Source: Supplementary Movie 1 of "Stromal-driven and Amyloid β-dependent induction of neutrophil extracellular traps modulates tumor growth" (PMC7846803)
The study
The authors ask how fibroblasts from mouse pancreatic, lung and skin tumours affect neutrophils, including whether neutrophils release DNA as extracellular traps (NETs). Neutrophils isolated from mouse bone marrow are plated on poly-D-lysine and exposed to medium conditioned by tumour or normal fibroblasts, or to the activator PMA, typically for 3 h.

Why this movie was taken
It accompanies the description of the in vitro assay used to score NETs. Green is SYTOX Green, a nucleic acid stain that generally does not enter cells with intact membranes, so it marks DNA that is exposed or in cells with leaky membranes. The grey background appears to be transmitted light. The assay's images and videos were taken on a Zeiss Axio Observer.Z1 with an incubation chamber. Single panel. The treatment given to the cells in this movie is not stated, nor are the frame interval, total duration, scale or when the dye was added relative to filming.

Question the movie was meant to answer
How do the SYTOX Green signal and the appearance of the stained neutrophil behave over the recording?

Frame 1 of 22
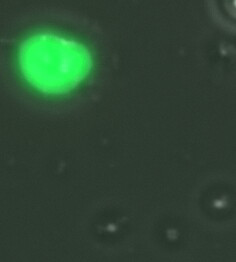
A neutrophil normally keeps its DNA packed in a lobed nucleus, behind an intact nuclear envelope and plasma membrane, with granules of proteases and myeloperoxidase in the surrounding cytoplasm. In NETosis as described in other work, histone modification and granule enzymes such as elastase loosen the chromatin, the nuclear lobes and envelope are lost, and DNA swells into the cell before the plasma membrane gives way and chromatin spreads outside, carrying granule proteins that can trap microbes. SYTOX Green reports the late part of this sequence, when the dye can reach DNA, but it also stains cells dying by necrosis or late apoptosis.

This neutrophil has already passed that permeability step: SYTOX fills a broad, rounded body with no separate nuclear lobes. That fits chromatin that has decondensed and filled much of the cell, although the signal is near saturation and could hide lobes. The DNA still looks contained, with a smooth margin and no strands reaching outward; the faint surrounding glow is probably out-of-focus light. The partly visible round object nearby, probably another cell, and the small scattered particles lack comparable staining, so exposed DNA is confined to this cell. What follows should show whether its chromatin stays contained or spreads out.

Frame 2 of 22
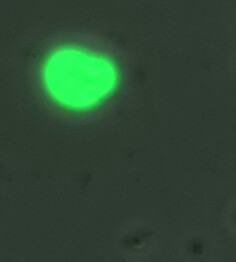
The neutrophil's chromatin stays contained over this interval: the SYTOX-stained body keeps almost the same size and still has a smooth margin, with no strands or cloud of DNA spreading from it. The cell has not crawled, because the surrounding particles shift by the same amount and in the same direction. The focus changed too, so the sharper edge and more even staining cannot be read as further decondensation or more dye entry.

The clearer outline refines the first note: the DNA mass is not simply round but has a large part and a smaller bulge, separated by a shallow indentation that was already hinted at. This could be the trace of a lobed nucleus that has swollen and partly merged, or chromatin pushing into a bulge of the cell; saturation hides the interior that would decide. Leaky membranes with retained DNA fit a stage before NET release, but equally a necrotic cell that never releases one.

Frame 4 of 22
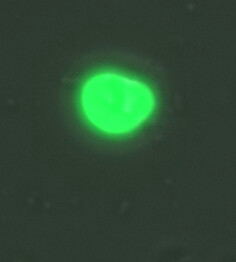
The neutrophil is still holding its DNA in one compact mass, with no NET release so far. The SYTOX-stained body keeps practically the same width, height, bulge and shallow indentation as in the previous note, and the cell stays in register with the particles around it, so it remains attached in place and is not crawling.

The particles turn from dark to pale, a focus close to that of the opening frame. Against that frame the stained body now covers about a fifth more area and gives about a fifth more total SYTOX signal. The dye has therefore probably not reached a steady level: either more is entering, or opening chromatin is offering more binding sites.

The wider glow is better explained by out-of-focus light than by DNA leaking out, and a faint wisp beside the cell was already there as a dark mark, which argues against a newly extruded strand. The paler patches inside the mass were also present at the opening focus, so they are probably cell structures seen in transmitted light and not rearranging chromatin.

The persistent indentation suggests that something stable shapes the DNA, perhaps residual nuclear structure, the cell cortex or stiff chromatin. Paused NETosis and necrosis remain equally possible.

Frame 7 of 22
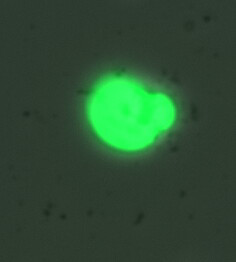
The stained DNA mass has been swelling and now swells further, mostly on the side away from the bulge. Over the steps before the last one, with focus little changed, the stained body kept its shape but grew by roughly a tenth in area as total SYTOX signal kept rising. In the last step its area grew by about a sixth more, and its width by about an eighth. Relative to the fixed particles, the far side and one flank advanced most, the bulge's tip less, and the opposite flank hardly at all.

The bulge now stands out as a distinct rounded lobe, but its tip moved little. It is set off mainly because the two clefts flanking it stayed close to the old edge, as if something held the mass there, while the rest expanded. Focus also jumped in this step, so part of the sharper lobe and larger outline may be a different optical level. However, an earlier frame with dark particles showed only a shallow indentation, which makes focus alone a weaker explanation.

Chromatin decondensing and taking up water could expand like a gel and press against the residual nuclear envelope or cell cortex; in human neutrophils such swelling pressure drives membrane rupture (PMC6138659). Osmotic swelling of a necrotic cell could look similar. The smooth margin, without strands or a spreading cloud, shows that most DNA remains contained, so this is not yet a clear NET.

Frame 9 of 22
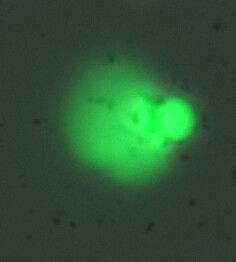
The neutrophil now loses containment: chromatin from its main body spreads outward as a diffuse SYTOX-positive cloud, which nearly doubles the stained area and adds about two fifths to its height. Release began one frame earlier, when the margin first turned hazy. The particles remain well defined, so defocus alone cannot explain this. The cloud now covers a dark wisp that lay beside the cell, while another particle has moved outward, probably carried by the expansion.

Release is uneven. The main body softened and dimmed first on the side away from the lobe, then more widely, as expected if a similar amount of DNA fills a larger volume. The lobe stays bright and sharply bounded; its size hardly changes, but it shifts slightly outward, as if pushed by the expanding material behind it. A bright core remains beside it. Probably the barrier failed around the main body, letting decondensed chromatin expand, while residual membrane or cortex still confines the lobe.

This strengthens the earlier swelling reading and favours NET release over a necrotic cell retaining its DNA. SYTOX alone cannot show granule proteins on that DNA, or what triggered its release.

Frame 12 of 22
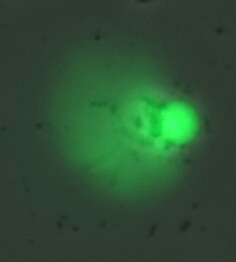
The neutrophil's released chromatin keeps expanding and thinning, continuing the NET-like release. The SYTOX-positive cloud fades as its margin advances, mainly as expected if the DNA occupies more volume. Its total signal also falls by nearly a fifth, so bleaching, or DNA lost from view, probably adds to dilution. The stained area now grows by about a quarter, much less than in the initial burst, which fits a hydrated chromatin gel relaxing after its confinement fails.

The particle beyond the lobe-free side keeps moving outward at a fairly steady pace with the cloud. However, another loose particle crosses the field independently, so medium flow may contribute. The wisp stays fixed among the attached particles, suggesting that the chromatin spreads over it rather than dragging it.

The bright core now empties too, exposing textured material that may be cell remnants. The lobe stays bright, sharp and nearly unchanged in size, so its barrier probably still holds; its brightness argues against strong bleaching, though saturation could mask some loss. Two faint dark streaks in the cloud, radiating from the remnants, could be folds or bundles of chromatin, but distinct NET strands are not resolved.

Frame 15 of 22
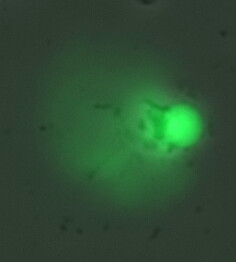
The neutrophil's released chromatin now fades more than it spreads. The SYTOX cloud dims step by step and its total signal falls by about a fifth, while its detectable area stays nearly constant. Its margin creeps outward on the side away from the lobe but recedes on one flank, so this is no longer an even expansion. Bleaching, DNA leaving the focal plane or loss of soluble fragments could account for the missing signal.

The particle that had been moving outward with the cloud is abruptly swept sideways, away from the lobe side, and then lost. The other loose particle jumps the same way in the same step, so a pulse of medium flow is the likely cause, and flow may also be skewing the cloud. Yet the cloud's margin moves far less than the loose particles. That suggests its chromatin is held together and to the cell remnants, unless the particles lie at a different height.

More signal remains in the sector beside the lobe, where a straight streak pointing back to the cell remnants persists from frame to frame. It is probably a fold or bundle of chromatin, but not a resolved NET strand.

The lobe keeps its size and sharp edge beside the textured remnants, so its DNA remains confined. Its near-saturated centre shrinks slightly, perhaps from bleaching or slow loss, but shows no rupture.

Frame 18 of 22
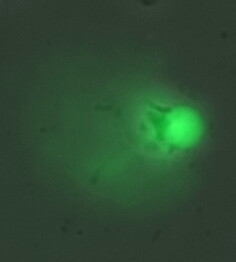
The neutrophil's released chromatin continues to fade slowly, with no second burst. The SYTOX cloud loses a further eighth or so of its total signal without covering more area: its faint edge creeps out on the side away from the lobe while one flank recedes toward the cell. This is a slow drift and thinning of the cloud, not continued swelling in all directions, and medium flow may contribute. Much of that side is now close to background, so part of the released DNA may become too dilute to detect without being gone.

The fading remains uneven: the sector with the straight streak outlasts the rest of the cloud, suggesting denser or more tightly bundled chromatin, or chromatin held by attachment to the surface or cell remnants.

The lobe keeps its size beside the persisting remnants, so most of its DNA still appears confined. Its brightest centre contracts further and its edge softens, but the particles also blur, making defocus a likely cause of the softer edge. Dimming in both lobe and cloud makes some bleaching more plausible, although slow leakage from the lobe is not excluded.

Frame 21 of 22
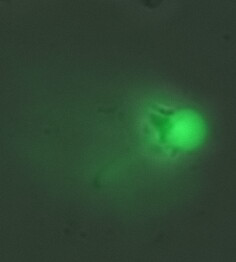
The neutrophil ends this interval with the same split outcome: most of its released chromatin is very dilute, while the lobe still holds a compact share. The SYTOX cloud loses about a quarter of its remaining signal, with no new burst, and its far side now almost merges with background. Particles are blurrier too, so defocus makes any further advance of the margin uncertain.

The streak persists but now curves toward its outer tip, where a dark speck sits. The speck creeps outward relative to the attached particles, continuing a slow movement that has carried it about a quarter of a lobe diameter since the streak became distinct. A speck stuck to the surface would not do this, so the chromatin there is probably not anchored at its tip. More likely the speck is caught in a strand or fold that is still held at the remnants and is slowly stretched or bent by the loosening gel or by flow.

The lobe dims at its centre without growing or breaking its rounded outline, so dilution by swelling does not explain its loss of signal. Bleaching, defocus or slow DNA leakage remain possible. The remnants persisting beside it fit a collapsed cell body, making release from this neutrophil substantial but incomplete so far.

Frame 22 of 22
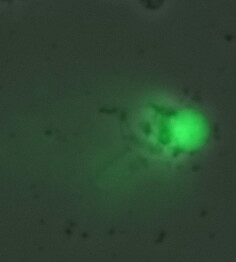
The neutrophil ends the recording with its DNA still divided between a very dilute NET-like cloud and a compact lobe, with no second release. The lobe keeps its size and rounded outline, and its centre does not clearly dim further. Its edge firms up as the attached particles sharpen, so the earlier softening was mostly defocus rather than its barrier failing.

The new focus again shows the low, rounded, textured body against the lobe, with weak SYTOX signal, as expected for a collapsed cell remnant that has lost most of its chromatin. Its dark internal structures match those seen at this focus around the time of release, so the remnant has stayed in place while the DNA left it.

The cloud is fainter, partly perhaps from the change of focus. The streak remains as a thin line running out from the remnants, within a broad SYTOX-positive patch. The speck at its tip is no longer visible although surface particles are clearer, so it probably lay above the surface or has moved, which fits something held within the DNA gel.

Overall, containment, swelling, abrupt one-sided release and slow thinning favour NETosis over simple necrosis, but without granule-protein markers or the treatment this stays an inference.

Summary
A neutrophil keeps its chromatin compact behind the nuclear envelope, cell cortex and plasma membrane. In NETosis, as known from other work, chromatin decondenses, swells until it meets the plasma membrane, and is briefly held there before the membrane bursts (PMC6138659). Time can be given only by frame, because the interval is unknown.

This neutrophil was already permeable to SYTOX Green at frame 1, so the start of dye entry was not recorded, but staining was still rising: signal and stained area grew gradually through frame 6. Over these frames its DNA stayed in a compact, smooth-edged mass with a shallow indentation. By frame 7 the mass had swollen further, mainly away from a rounded lobe that now stood out, although focus also changed. At frame 8 containment failed and DNA spread from the main body as a diffuse cloud, nearly doubling the stained area by frame 9. By frame 12 the cloud was several times wider than the lobe, and textured remnants were exposed. From frames 12 to 22 it faded towards background without a second burst. Its area hardly grew after frame 12 while its total signal fell by more than half, so dilution in an expanding gel cannot be the whole account; bleaching, defocus or DNA loss must contribute. The lobe remained compact to the end.

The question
The movie answers this clearly for signal and appearance, but only partly for mechanism. SYTOX staining began bright, near-saturated and confined (frames 1–7), spread abruptly into a haze (frames 8–9) that reached roughly two and a half times the early stained area by frame 12, then became faint and uneven (frames 18–22), while a bright lobe persisted. The neutrophil changed from a smooth, compact stained body to a textured remnant beside that lobe. Frames 7, 8 and 9 show the transition best. The authors' caption describes this cell as undergoing NETosis and takes the "sudden haze" as the mark of NET release, which matches frame 8. The sequence favours NET release over necrosis with retained DNA, but one cell, an unstated treatment and no granule-protein marker cannot by themselves establish NETosis, its trigger or its duration.

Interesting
1. DNA stayed contained well after dye entry, while staining and area crept up. Permeability alone may not release chromatin; a cortex, residual envelope or insufficient decondensation could hold it. The delay is clear, its cause is not. Film membrane, lamin and actin reporters with SYTOX from before permeabilisation, and test PAD4 or elastase inhibitors.

2. One lobe kept its DNA while the adjoining body emptied. A surviving barrier could make release incomplete, but the lobe might instead be a second, closely apposed dead neutrophil. Retention is clear; single-cell origin is only moderately likely. Label nuclei and membranes beforehand, then image in three dimensions.

3. The cloud spread mainly away from the lobe, on the side that had swollen most, and one sector with a streak outlasted the rest. A local rupture site is possible, since in human neutrophils the break point can be predicted from cell shape and nuclear position (PMC6138659). Medium flow also acted: loose particles were swept the same way around frame 13, while the cloud moved far less, as if held together and to the remnants. The asymmetry is clear; its cause is a guess. Control flow, use unsaturated confocal imaging, stain histones and elastase, and add DNase.

